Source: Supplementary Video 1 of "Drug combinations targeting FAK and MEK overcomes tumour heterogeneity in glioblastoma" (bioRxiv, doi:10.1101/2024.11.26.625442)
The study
The authors screen for drugs that act together with loss of focal adhesion kinase (FAK) activity in glioblastoma stem cells, then test FAK inhibitors (such as VS4718) and MEK inhibitors (such as trametinib), alone and combined, in 2D culture, 3D spheroids and mice.

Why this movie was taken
It is one of four videos of the 3D spheroid invasion assay. About 2000 cells per well form a single spheroid over 3-4 days in a U-bottom low-attachment plate, are overlaid with Matrigel (4 mg/ml), and are treated with drug or vehicle. The assay conditions are DMSO (0.1%), VS4718, trametinib and both drugs. The caption does not say which this is; by file order it may be the DMSO control, but this is unsure. The cells are described as human glioblastoma; the line is not named for this video. Label-free phase/brightfield, IncuCyte S3, 10x objective, one panel. The methods give one image every 3 h over 12 days; no clock or scale bar is visible in the two frames seen.

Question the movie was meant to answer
How do the spheroid core and the surrounding area change over time under this condition?

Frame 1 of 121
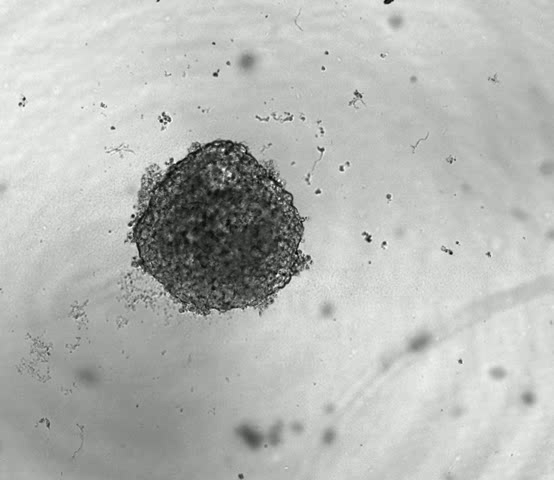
Glioblastoma cells, denied a surface to grip, have bound to one another and packed into a single compact spheroid, now surrounded by Matrigel, a laminin- and collagen IV-rich basement-membrane gel. In other work, rim cells bind such matrix through integrins, which activate FAK and Src to turn over adhesions and drive protrusion, while growth-factor receptors and integrins feed RAS-RAF-MEK-ERK signalling, supporting division, survival and motility. The assay asks whether cells hold together, proliferate or invade when FAK, MEK, both or neither is inhibited; which treatment this spheroid received is not stated.

Invasion has not visibly begun: the spheroid keeps a nearly continuous, sharp border, with individual rounded cells resolvable along it and no strands of cells radiating into the gel. The small, loose clumps on its flanks are probably cells or debris that never fully compacted, rather than invaders. Isolated round bodies and a few thread-like pieces lie well away from the rim; they are probably stray cells and debris left from seeding, since they are already there at the start. The core is dark mainly because many cell layers block light, so it cannot be read as hypoxia or necrosis from this frame alone.

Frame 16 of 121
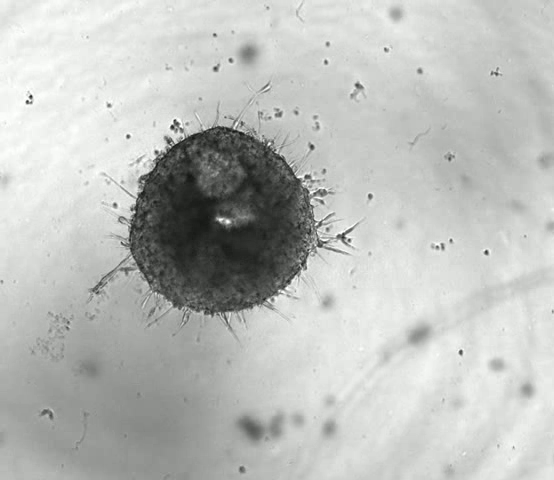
Rim cells have switched from holding together to invading: they now anchor in the Matrigel and send thin, tapering processes outward around most of the spheroid. The spheroid tightened slightly first, its border smoothing as flank clumps drew in, so at least some of those clumps were probably viable cells rather than the uncompacted debris suggested earlier. The first fine processes curved along the rim. More then pointed radially, and several now carry thicker, spindle-shaped bodies, suggesting that cells are following their leading processes out. Actin-driven protrusion with integrin grip, and probably matrix proteolysis, would explain this; whatever the treatment, it has not blocked initial invasion.

After that brief tightening the spheroid has already widened by roughly 10%, most simply through division, so growth and invasion start together. Its centre has darkened, consistent with denser packing or thickening. Two paler interior patches have become distinct; they could be thinner regions, fluid-filled spaces or loosened dying cells, which unlabelled light cannot separate.

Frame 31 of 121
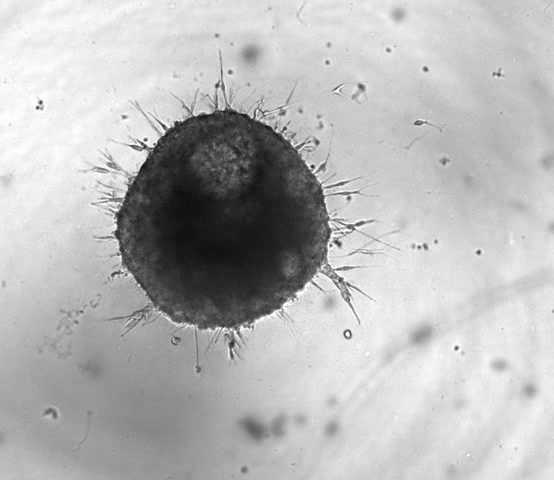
The spheroid is now growing and invading at once: it widens steadily by roughly 15%, most simply through cell division. Its darkening core fits a thicker mass, although loosening or flattening could also contribute to the widening.

Rim cells keep renewing their invasive front rather than just lengthening old processes. The earlier long strand opposite the main invasive side disperses while new spindle cells and processes emerge nearly all round. One flank builds a thick, branching multicellular strand, suggesting that followers remain attached behind leader cells.

A few cells probably break free. One spindle cell moves progressively away from the rim, trailing a process; another leaves, then rounds up and stops. Its prolonged rounding argues against an ordinary division and could mean lost adhesion or death.

The central pale patch fades as the core darkens, making a stable cavity there unlikely. The larger granular patch persists, and a small one appears near the rim; neither establishes necrosis.

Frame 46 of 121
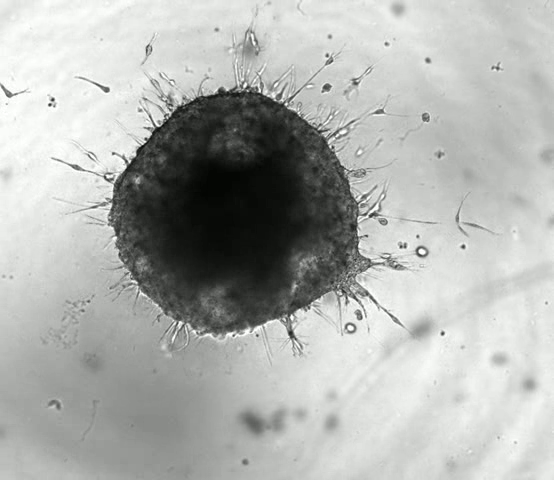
Expansion and escape continue together, with no sign of growth arrest. The spheroid widens by roughly another 15%, mostly at a steady pace, most simply through division. If it stays near-spherical, that is about half again its volume. Its core darkens, while paler patches appear or enlarge in the outer zone. The large granular patch shrinks and dims late, so these patches are probably local differences in thickness or packing rather than growing necrosis, though death is not excluded.

Invasion shifts further toward single cells. Spindle cells now lie well beyond the rim on several sides, with two-ended processes typical of mesenchymal-type crawling through matrix. Not all keep moving: the earlier wandering cell rounds up early in the interval and stays round and in place, too long for ordinary mitosis. A long pause, lost adhesion or death would look the same here. By the end a second invader has reached toward it with a long thin process.

The thick strand's base broadens into a cone of packed cells that splits into several tips, consistent with followers pushing or being pulled in behind leaders. Invasion stays sparser on the opposite lower flank, where the rim advances mainly as a smooth sheet.

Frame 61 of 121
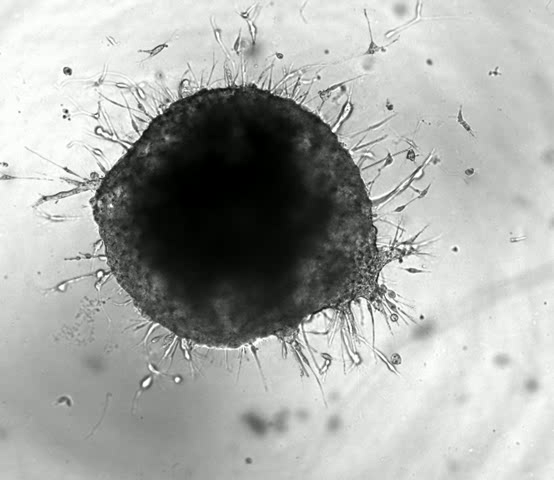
Invasion now recruits most of the rim, while the spheroid widens by only about 10%, less than before. Division may be slowing, or more cells may be leaving for the gel, but the rim never stops advancing. Processes and spindle cells thicken into a dense fringe, including along the sparse lower flank, so that flank was late rather than unable to invade. At the opposite shoulder, the rim draws into a point and extends a thick branching strand, much as the first cone did. Followers probably use tracks opened by leaders through proteolysis and traction, repeating the collective mode beside single-cell escape.

Rounding proves to be a pause for some escaped cells. The long-round wanderer, touched by a neighbour's process for several frames, sprouts spikes at frame 54 and crawls off as a branched spindle; it was alive after about 20 frames (roughly two days) without visible migration. On the upper flank opposite the cone, another invader rounds up for about eight frames and then re-extends. At least two other distant cells round up and stay round, so lost adhesion or death remains possible for them. Beyond the lower rim, a small bright body separates from a branched invader and stays close to it; it could be a daughter cell, a retracted neighbour or a shed fragment.

The dark core spreads and the pale patches mostly fade, favouring thickening over enlarging cavities. Its opacity still hides whether inner cells are hypoxic or dying.

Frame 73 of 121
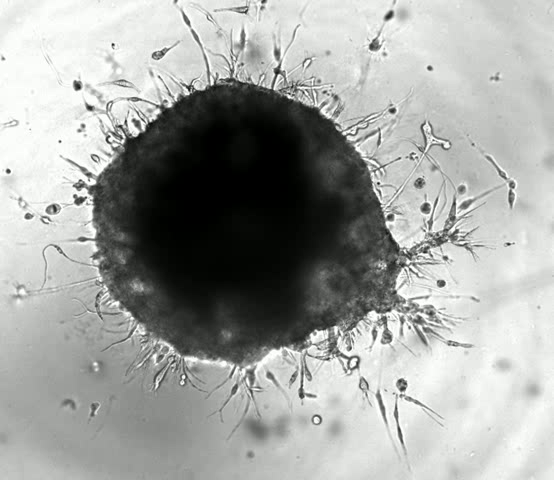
Collective invasion is now concentrating at the cone flank and collapsing at the opposite shoulder. The cone divides into two branching multicellular strands, and the rim between them becomes a concave arc. This probably means that leaders pulling on the matrix put the edge under tension while followers stream into both tips. At the opposite shoulder the strand thins and breaks up into separate cells, and the rim's point relaxes, so strands need continued adhesion and cell supply. One large cell of that strand has just rounded up with a dense bar across its middle, as expected of chromosomes lined up on a metaphase plate. Cells released from the strand can therefore apparently still enter mitosis in the gel.

Single-cell escape also extends. Spindle cells clear the lower fringe late in the interval, and a branched cell probes the gel while apparently tethered to the rim by a long process. Beyond the cone, the revived wanderer compacts, becomes two joined bodies over one step and then two separate crawling cells, probably a division. Of the two bright bodies noted earlier, the larger re-extends while the small one stays round. More round cells collect near the cone; division, pausing and death all remain possible there.

The spheroid widens by roughly another 8%, so growth continues without clear further slowing. Pale patches return near the cone's base, probably reflecting looser packing, but local death cannot be excluded.

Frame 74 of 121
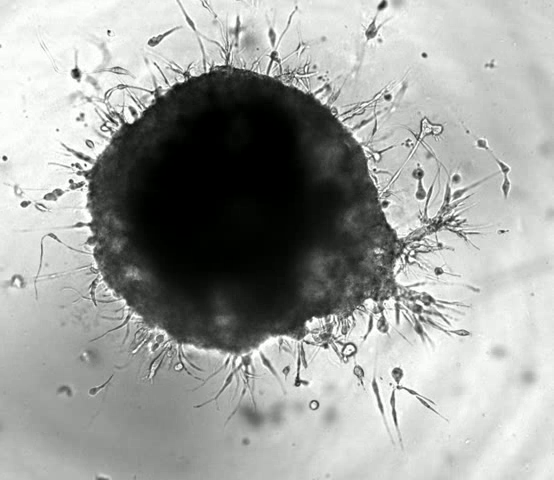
Over this single step an invader divides while the spheroid itself holds steady. At the shoulder opposite the cone, the rounded cell with the metaphase-like bar has become two adjoining bodies, fitting chromosome separation and cleavage. Its timing, rounding and then splitting within one or two frames, is what sets mitosis apart from the much longer rounding of other invaders. The spheroid's width is essentially unchanged, and the shift of spheroid and debris together is field displacement, not migration or growth.

Several other rounded cells polarise again. Near the cone, one of two neighbouring round cells stretches toward the other, leaving them apparently joined. Another between the two strands puts out fine processes, and a compact cell beyond the sparse lower flank becomes a tailed spindle. Fast actin remodelling with renewed integrin grip would explain this, and again shows that at least some rounded cells are viable and pausing.

The tethered branched cell draws its arms into a broader tip, probably retesting the matrix before choosing a direction. Both collective strands persist, and a cell at the lower strand's tip advances slightly as its body thickens.

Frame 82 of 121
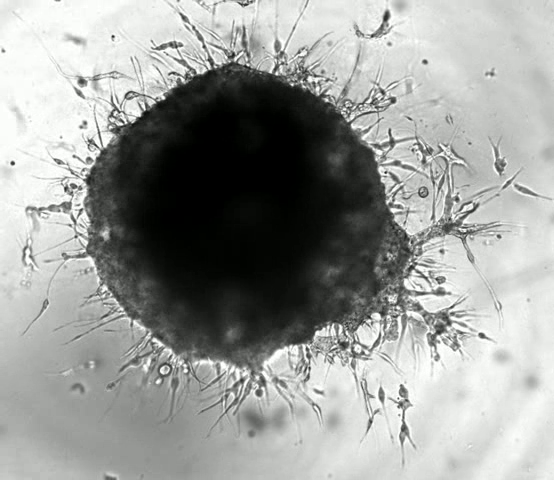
Invasion is reorganising around a few collective outgrowths while single cells keep fanning out. The upper cone strand consolidates from a brush of fine processes into a thicker trunk, from which branches reach up toward the formerly isolated branched cell and a long process runs outward. The lower strand gathers into a radiating knot of cells. The small point already forming on the lower rim sharpens over a tuft of processes in the first half of the interval, then blunts as the rim beside it advances, so the once-smooth flank briefly takes on the same mode. Leader traction along opened tracks, with cohesive followers, would explain this.

Beyond the upper strand, linked cells draw together into two thick bodies, then part late: one puts out two long horns, the other leaves as a spindle. Contact followed by repulsion fits, though division is possible. Near the cone, the re-extended cell of the round pair apparently crawls past its granular neighbour, which stays round, so the two share a site but not a fate. At the opposite shoulder, the two bodies of the dividing cell merge into one outline and then send out arms; overlapping daughters or an incomplete division would look alike.

The spheroid widens by about 5%, and its paler patches mostly dim, consistent with continued thickening rather than spreading cavities.

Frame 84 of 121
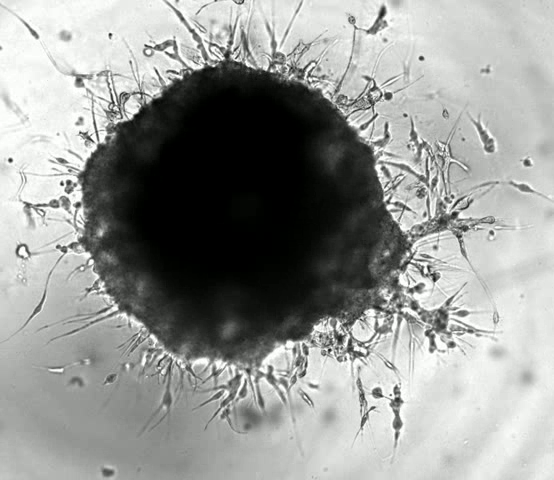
Single invaders are outrunning the mass: the spheroid's width is essentially unchanged, while individual cells relocate. The clearest move is on the upper flank opposite the cone. There, a spindle body leaves its place near the fringe and advances over both steps, along a thin process already in the gel, by about a quarter of the spheroid's width. Such a move probably needs integrin anchorage at the front and actomyosin contraction to pull the nucleus and body through. Below it, another spindle lengthens its leading process outward while keeping its tail.

The parted pair beyond the upper strand keeps diverging. The two-horned cell narrows and moves by a little under a tenth of the spheroid's width, horns first, so it has apparently chosen a direction. Its partner trails a long process back toward the upper strand; contact with the strand may persist, so complete detachment is uncertain.

Other cells pause: a spindle beyond the lower fringe retracts into a compact body, and one on the far flank rounds up brightly. Mitosis, detachment or brief retraction all fit. The large bright round body at the lower rim disappears, fate unknown.

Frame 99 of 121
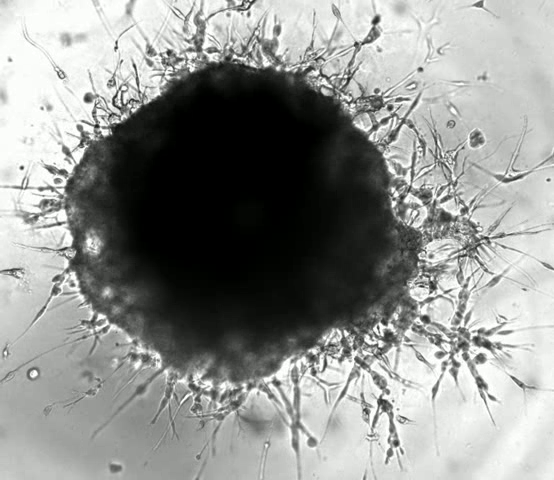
The collective outgrowths are now loosening and linking into a network, while the spheroid widens by roughly another 7%, so the short plateau was not growth arrest, though widening is slower than early on. The lower strand's compact knot opens into a star of spindle cells and multicellular chains. One chain grows up toward the upper strand and nearly bridges the two. The upper trunk broadens and its tip fans out, with rounded clear gaps opening between trunk and rim. Leaders probably split the clusters by pulling outward, with local matrix clearance perhaps widening the gaps. Division could also supply the added cells.

Along the lower rim, the blunted point is absorbed as its neighbours catch up, while long strands of cells extend beyond it.

The parted pair shows how invaders diverge. The horned cell withdraws its horns early, compacts and stays lumpy, too long for ordinary mitosis. Its partner also compacts, for about four frames, but a chain from the upper strand then reaches it and it appears to spread into a large several-armed cell. Contact with other invaders may restore traction, but one case cannot show that. A spindle beyond the lower flank rounds up and stays round. Pale patches strengthen on the flank opposite the cone, where looser packing or death remains possible.

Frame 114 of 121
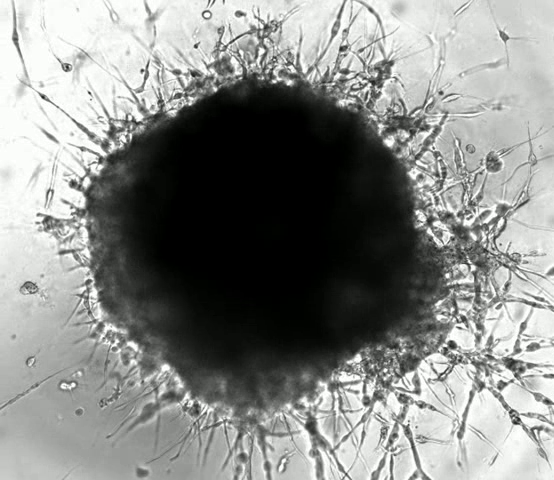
The invasive network is now being tied together and partly overtaken by the rim behind it. Early in the interval, the chain rising from the lower strand completes its bridge to the upper one, then persists as a multicellular column joined to the rim by short rung-like cells. This persistence suggests stable cell-cell adhesion and shared traction. The rim between the strands then bulges outward, narrowing the clear gaps beside it, so those gaps were not permanent cavities. The lower star stretches into longer branching chains, probably by leader pulling plus follower supply or division.

The spheroid widens by only about 5%, so its border is still advancing. The pale patches opposite the cone fade early, favouring changed packing over a lasting area of death.

Escape diverges by flank. On the upper side opposite the cone, long spindles line up radially and reach far into the gel. Below them, long processes disappear, leaving a shorter fringe, and a distant elongated cell compacts. The lumpy cell never re-extends, making death or lost adhesion likelier there.

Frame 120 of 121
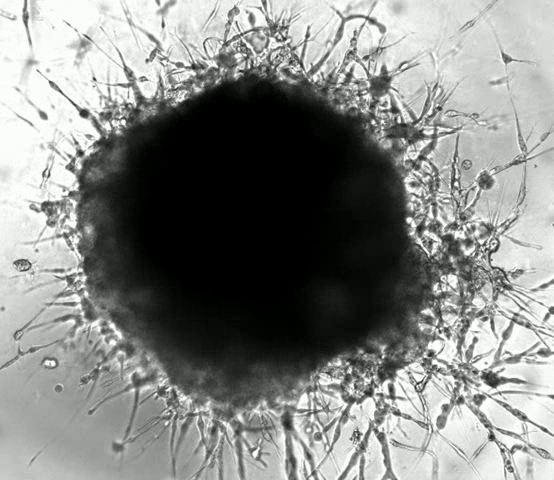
The spheroid mass is nearly steady while the invasive network keeps remodelling. Its width grows by only about 1-2%, close to the slow pace just before, and six frames are too few to show arrest. Spheroid, distant cells and debris rotate together by about 4 degrees, so much of the apparent sweep is gel or plate rotation, not migration.

On the flank opposite the cone, the shortened fringe lengthens again into radial processes, so that retraction was reversible. One process reaches a small round body I would have taken for debris, and on the lower side a longer strand now ends at a compact cell. These may be retesting of the matrix through actin protrusion and integrin grip.

Above the cone strands, a slender spindle lengthens outward until its tip meets a thin process from an isolated star-shaped cell, so the network is apparently still gaining links far from the rim. The lumpy cell beside it stays round. The bridge between strands persists, supporting stable adhesion and shared traction, while its lower chains remain strung with cell bodies.

A large, clear rounded body becomes prominent in the fringe at the top; it could be a swollen cell or a fluid space. The outer zone darkens on the flank opposite the cone, fitting thickening, while the lowest rim stays pale.

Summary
Glioblastoma cells work here as a cohesive, expanding mass whose rim continually supplies invaders. At 3 h per frame, 121 frames would span 15 days rather than the stated 12 (which would need about 2.4 h), so times are given as ranges. At the start the spheroid is compact, with no invading strands. By frame 16 (about 36-45 h) it has tightened briefly, begun to widen and sent processes into the Matrigel, probably through integrin grip and actin protrusion. By frame 46 (day 4-6) single spindle cells lie free in the gel and a multicellular cone has formed. By frame 74 (day 7-9) the cone has split into two collective strands. From about frame 103 (day 10-13) a chain of cells bridges them. Throughout, single cells leave, pause and round up; some later re-extend, and at least one shows a metaphase-like plate and becomes two bodies (frames 73-74). Spheroid width roughly doubles by frame 120, most simply through division. Widening slows gradually, from about 15% per 15 frames early to about 4-5% late, with no clear arrest. The core becomes opaque, consistent with thickening.

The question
The core expands and darkens, roughly doubling in width (frames 1, 46, 74, 120). The surrounding gel goes from holding only stray cells and debris to a dense fringe of single cells, strands and linked chains (frames 16, 46, 84, 120). Neither growth nor invasion is blocked. Of the four videos, this spheroid grows most: its width rises about 2.1-fold, against about 1.6-fold in Videos 2 and 3 and only about 1.1-fold in Video 4. Video 2 also invades late and sparsely, and Video 3 disperses into a ragged fringe. The authors describe the drug combination as giving little core growth and invasion that rises and then declines, which only Video 4 resembles. Video 1 is therefore probably the vehicle control, but this rests on one spheroid per condition and no label. Opacity hides hypoxia, death and division in the core, and width alone cannot separate growth from flattening. Late invaders reach the field edge, so final invasion distance is underestimated.

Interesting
1. Contact may revive paused invaders. One wanderer stays round from frame 33 to 54, is touched by another invader's process from about frame 46, re-extends at frame 55 and probably divides at frames 65-66. A second compacts at frames 88-91 and spreads arms after a chain reaches it. I am confident that rounding is sometimes reversible, but not that contact causes it: other cells re-extend without obvious contact, and some stay round to the end. Nuclear and caspase-3/7 reporters with faster imaging, and laser cutting of the touching process, would test it.

2. The main cone arises on the rim sector that carried a loose clump in frame 1. The clump is gone from the surface by about frame 13, however, and the founding strand appears only around frames 24-26. Clump cells as leaders are therefore a weak guess. Labelling the clump cells, or mapping clumps against strands across many spheroids, would test it.

3. A bridge joins the two strands and persists (about frames 103-120), suggesting that invaders reconnect through stable adhesion or shared matrix tracks. I am moderately confident of persistence, less so of contact, because depth is unresolved. Confocal imaging of membranes and N-cadherin, plus laser cutting of the bridge to test tension, would help.

